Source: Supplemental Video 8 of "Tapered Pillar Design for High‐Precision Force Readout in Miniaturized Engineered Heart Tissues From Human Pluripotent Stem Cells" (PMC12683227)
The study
The authors form miniature engineered heart tissues around pairs of flexible silicone (PDMS) pillars in 96-well plates and compare straight (90°) pillars with pillars tapered towards mid-height (75° or 80°), at several stiffnesses (10 to 16 N/m). Each tissue is a mix of 70% cardiomyocytes, 15% cardiac fibroblasts and 15% endothelial cells, all derived from one human induced pluripotent stem cell line, in a collagen/Matrigel gel.

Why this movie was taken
It appears to be one of the contraction-assay recordings, made on day 7, 10 or 14 on an inverted microscope at 37 °C, for 10 s at 100 frames per second. Software tracks pillar displacement to calculate force. Single panel; no fluorescent marker is described for these recordings, and the colours have no stated meaning. The dark body is the tissue; the two bright rounded rectangles are the pillars. The caption does not give pillar angle, stiffness, day, or whether the tissue was spontaneous or electrically paced (1 or 2 Hz). No scale bar or clock.

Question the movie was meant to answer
How do the tissue and the two pillars behave over the recording, and with what timing and extent does anything move?

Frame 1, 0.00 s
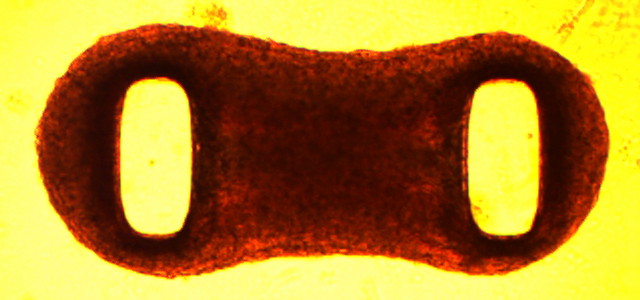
The cardiomyocytes, fibroblasts and endothelial cells have compacted their collagen/Matrigel gel into one continuous tissue anchored around both silicone pillars. The bridge between the pillars is narrower than the rounded ends that wrap them. This waist is what a gel develops when cells, probably mainly the fibroblasts, pull the matrix inward while the pillars hold its ends apart. The tissue is dense enough to block most of the transmitted light, and only its thinner margins show a granular, cell-scale texture.

In engineered heart tissue generally, an action potential spreads between cardiomyocytes through gap junctions, calcium enters and is released from the sarcoplasmic reticulum, and sarcomeres shorten together. The bridge then pulls the pillars toward each other. As calcium is pumped away, the muscle relaxes and the bent pillars spring back, re-stretching it. Each pillar therefore acts as both load and force gauge: deflection multiplied by stiffness gives force.

The recording can test whether this tissue beats, how regularly, and whether both pillars move together. A single frame cannot show whether the muscle is at rest or mid-twitch. The intact bridge and the closely fitted tissue around both pillars do show that it is mechanically coupled to both, probably already under steady resting tension.

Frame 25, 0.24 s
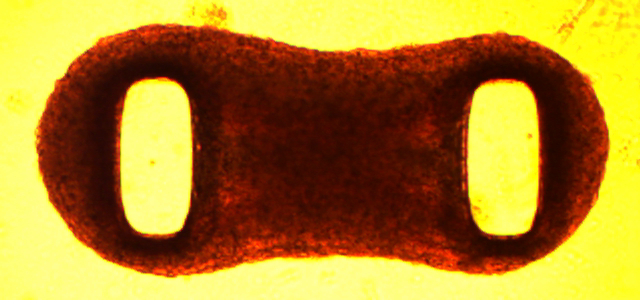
The cardiomyocytes contract: the tissue rests for the first tenth of a second, then a coordinated beat begins and is near its peak by 0.24 s. Both pillars are drawn inward together, each by about 0.1% of the distance between them. That is so small that it is easily missed by eye, but the two movements are opposite and simultaneous, so they are a real pull on the silicone. The bridge tissue itself shortens much more, by about 2% between its two ends. An onset this abrupt across the whole bridge is what electrically coupled cardiomyocytes produce when calcium rises in all of them nearly at once.

The beat does not begin symmetrically. Near 0.12 s the middle of the bridge first shifts sideways, both margins moving the same way by about 0.3% of its width, while the pillars have made only a small part of their travel. The bridge then widens as its opposite margin turns outward. The shift is probably from uneven activation, or from contractile cells lying off the line between the pillars. A tilt of the tissue could add to it.

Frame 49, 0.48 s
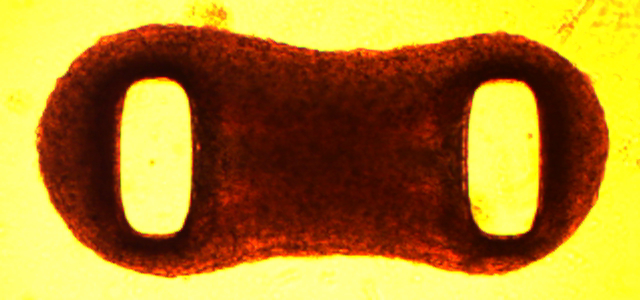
The muscle reaches peak contraction near 0.32 s and is well into relaxation by 0.48 s. At the peak the pillars are about 0.23% closer together than at rest and the bridge is about 2.5% shorter along its length. It is about 1% wider at the waist, as a nearly incompressible tissue should be when it shortens. Both pillars then let go together, losing half their deflection by about 0.46 s, and the bridge's texture changes quickest during this release.

At 0.48 s roughly a quarter of the pillar deflection remains. The fall fits calcium being pumped back out of the cytosol while sarcomeres detach and the bent silicone re-stretches the muscle, although calcium itself is not recorded. The time from onset to peak, about 0.22 s, is close to that of other engineered tissues from human stem-cell-derived cardiomyocytes and fibroblasts, where it averages about 0.17 s and the whole contraction lasts about 0.4 s [PMC10828555]. As it relaxes, the bridge swings slightly to the opposite side from its first sideways shift.

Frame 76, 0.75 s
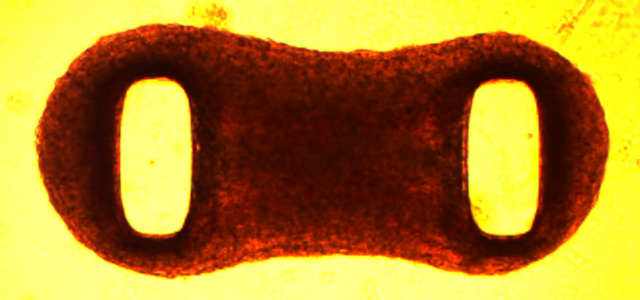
The muscle finishes relaxing and enters diastole; the texture change at 0.48 s was the end of this relaxation. The pillars recover 90% of their deflection by about 0.52 s, roughly 0.4 s after the beat began, and by 0.75 s their spacing is back to its starting value. The bridge tissue is slower: it is 90% recovered only near 0.60 s and at 0.75 s still holds about 5% of its shortening.

This slow tail probably comes from the viscous collagen/Matrigel matrix and its cells, which creep back after the elastic silicone has recoiled. A small residue of active cross-bridges could do the same, and the frames cannot separate them. The unchanged pillar spacing fits a diastolic balance in which steady tension from fibroblasts, matrix and resting muscle is matched by the pull of the silicone. Any constant bend in the pillars would not show here.

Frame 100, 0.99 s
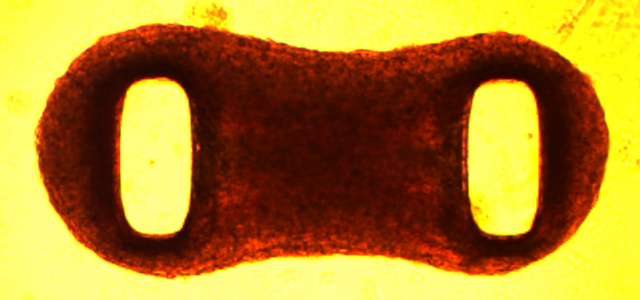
The muscle is at rest between beats. Neither pillar moves and the waist holds its width, while the last of the bridge's shortening fades from about 5% to about 2% of the previous twitch, too slowly to be new sarcomere activity. Small flickers in contrast beside one pillar build in no direction.

In cardiac muscle generally, this pause lets calcium return to the sarcoplasmic reticulum and the cardiomyocytes recover their excitability. Nearly 0.9 s has passed since the first beat began with no second one, so this tissue is not following 2 Hz pacing in these frames. A rhythm near 1 Hz or slower remains open, whether paced or spontaneous.

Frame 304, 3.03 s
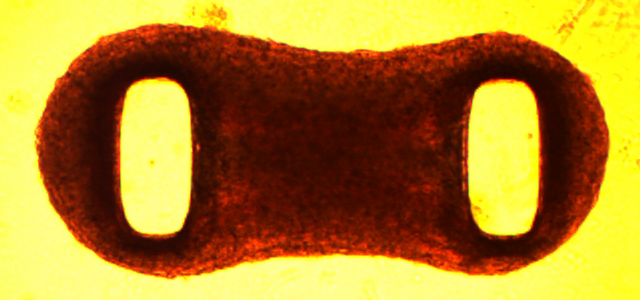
The cardiomyocytes beat twice in this interval, with contractions beginning near 1.1 and 2.1 s, and the tissue is resting again at 3.03 s. Each beat repeats the first: both pillars come in together to a peak about 0.2 s after onset, bringing their spacing down by about 0.23%, and are nearly released about 0.4 s after onset. The faint grain changes along the bridge margin near 2.3 to 2.4 s are the peak of the third beat and the start of its relaxation.

The beats are 1.00 s apart, which is what 1 Hz electrical pacing would give, although a steady spontaneous rhythm at this rate is also possible in human stem-cell-derived tissue. Between beats the pillar spacing returns to the same value, so passive tension from cells and matrix stays balanced against silicone recoil. That is expected, since gel remodelling generally takes hours to days.

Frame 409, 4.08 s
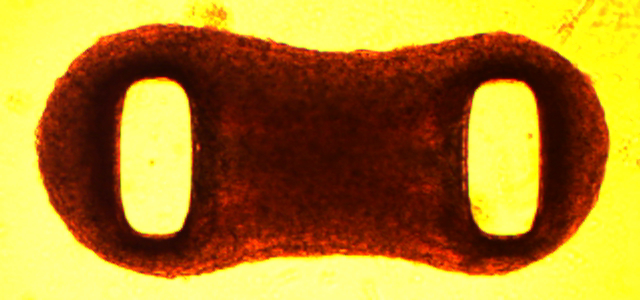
The cardiomyocytes make one more beat, the fourth, beginning near 3.1 s, peaking near 3.3 s and nearly over by 3.5 s, and the muscle is at rest again by 4.08 s. The interval since the previous beat is again 1.00 s and the pillars close by the same amount, so neither the rhythm nor the strength is changing.

The two pillars move by nearly equal distances, each close to half of the total. A single bridge pulls on both ends with the same tension, so equal deflection suggests the two pillars have similar stiffness and the tissue grips both about equally well. The bend cannot be turned into force here, because the stiffness and the scale of this recording are not given.

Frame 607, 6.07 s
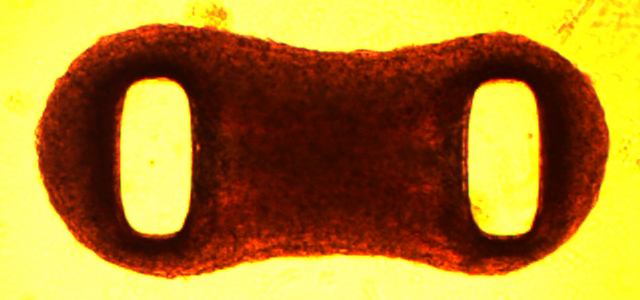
The cardiomyocytes beat twice, with contractions beginning near 4.1 and 5.1 s, and rest again at 6.07 s. The grain change at 5.20 to 5.33 s is the rise and peak of the sixth beat, half relaxed by about 5.45 s and nearly gone by 5.6 s. A fast onset and reversible, coordinated movement fit sarcomeres shortening and then relaxing as calcium is cleared. Both pillars move inward at the same time, so the beat does bend the silicone.

The bridge shortens far more than the pillars yield: about 2.5% along its length against 0.23% between pillars. The tissue just beside each pillar is therefore probably stretched as the middle shortens, acting as a soft spring in series with the silicone. Part of the mismatch could arise because tissue and pillar edges are seen at different heights.

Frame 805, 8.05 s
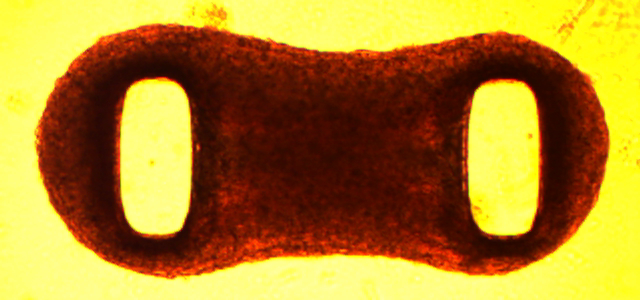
The cardiomyocytes beat twice again, beginning near 6.1 and 7.1 s, and the tissue is resting at 8.05 s. The second of these peaks at about 7.3 s, exactly where a once-a-second rhythm predicts it, and both pillars close by the usual 0.23% of their spacing.

The bridge changes shape the same way each time. Its middle first shifts sideways by about 0.3% of its width. The margin on the leading side stays out, the other margin reverses from inward to outward, and the waist ends up about 1% wider at peak. Because both margins are outward at the peak, the widening is a true bulge from shortening muscle rather than only a sideways slide. The same sideways start in each beat suggests a fixed cause, probably where activation begins or how the contractile cells are laid out.

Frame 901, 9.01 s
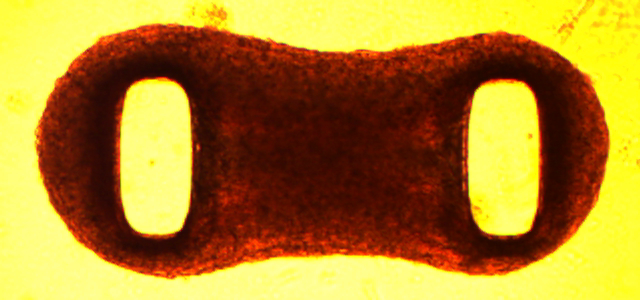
The cardiomyocytes make their ninth beat, beginning near 8.1 s and nearly over by about 8.5 s, and the muscle is at rest by 9.01 s. The grain change at 8.21 s belongs to the rising phase, when the pillars have made about 70% of their inward travel; at 8.37 s the contraction is still close to its peak. The margin and the tissue beside the pillars move with it, so this is shortening of the muscle.

The pillars' travel in this beat matches the first to within about 1 or 2%, with no extra beat, missed beat or alternation of strong and weak beats. Calcium release and re-uptake must therefore be about the same from cycle to cycle, although that is inferred from movement alone. At rest the pillar spacing is the same as before.

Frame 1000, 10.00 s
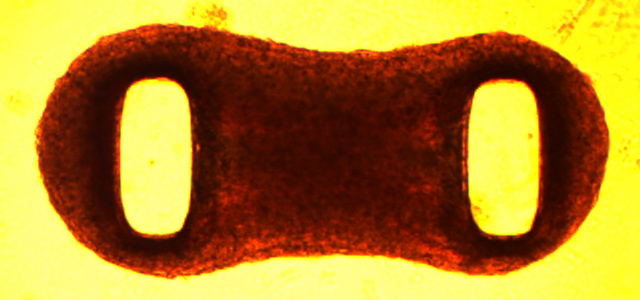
The cardiomyocytes make a tenth beat, beginning near 9.1 s, peaking near 9.3 s and nearly released by about 9.5 s, and the recording ends with the muscle in diastole. It closes the pillars by the same 0.23% as the earlier beats and follows the ninth by 1.00 s.

The pillar spacing at rest is unchanged from the start, and the bridge's resting length and waist width agree to within about 0.1%. The steady tension held against the silicone therefore shows no meaningful creep over ten seconds, and each beat is repaid by nearly complete relaxation. Strength and rhythm are constant, as expected of cardiomyocytes captured by 1 Hz pacing, though the frames carry no stimulus mark. A calcium or voltage signal would be needed to show the electrical events behind each twitch.

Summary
The cardiomyocytes beat ten times, with contractions beginning near 0.1, 1.1, 2.1 s and so on to 9.1 s. In each beat both pillars are drawn inward together, reach their closest about 0.2 s after onset and are 90% released about 0.4 s after onset. The tissue then rests for a little under 0.6 s. The bridge shortens by about 2.5% along its length and widens by about 1% at the waist. The grain changes near 2.3, 5.2 and 8.2 s are parts of these beats.

In cardiac muscle generally, electrical coupling and a calcium rise make sarcomeres shorten together, and calcium removal lets them relax. The bridge transmits the force to the pillars, whose recoil helps re-stretch it. The resting pillar spacing returns to the same value after every beat, so there is no detectable creep over ten seconds, although this does not measure the tension itself.

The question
Mostly answered. The beats are 1.00 s apart, regular to within a few milliseconds, assuming real-time playback. The two pillars move at the same time and by nearly equal amounts, each about 0.11% of the distance between them, so that distance falls by about 0.23%. The travel is the same in all ten beats to within about 1 or 2%. From onset the pillars take about 0.22 s to peak, and from the peak about 0.2 s to recover 90%. This is close to other tissues from human stem-cell-derived cardiomyocytes and fibroblasts, which average about 0.17 s to peak and 0.24 s to relax [PMC10828555].

The rhythm fits 1 Hz pacing. No stimulus mark is shown, but four other recordings from the same paper beat at the same 1.00 s interval, which independent spontaneous pacemakers would be unlikely to share. Force is not answered, because scale and pillar stiffness are not given. Pillar angle and day are also not given, so the movie alone cannot show what the pillar design did.

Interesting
1. Each beat starts with a sideways shift. The middle of the bridge moves to one side by about 0.3% of its width within about 0.05 s, before most of the pillar travel, and swings slightly to the other side as it relaxes. Sure of the movement, less of its cause: uneven activation, off-axis muscle or a tilt of the tissue could each produce it. Fast calcium or voltage imaging with a side view would separate these. One margin taken alone mixes this shift with the widening, so it recovers earlier than the bridge's length; that need not mean regions relax at different rates.

2. The bridge shortens about ten times more, as a fraction of its length, than the distance between the pillars. The tissue beside each pillar is probably stretched in series with the silicone, so part of the sarcomere work goes into soft tissue. Moderately sure, because tissue and pillars may be seen at different heights. The bridge also regains its last 5% of length more slowly than the pillars, as a viscous matrix would. Strain maps at several focal planes, and a myosin inhibitor such as blebbistatin to give the passive state, would test this.

3. Timing and strength are nearly constant over ten cycles, with no missed, extra or alternating beats. Reliable capture by a 1 Hz stimulus is the likely cause. Stopping or changing the pacing would show what rhythm the tissue keeps by itself.

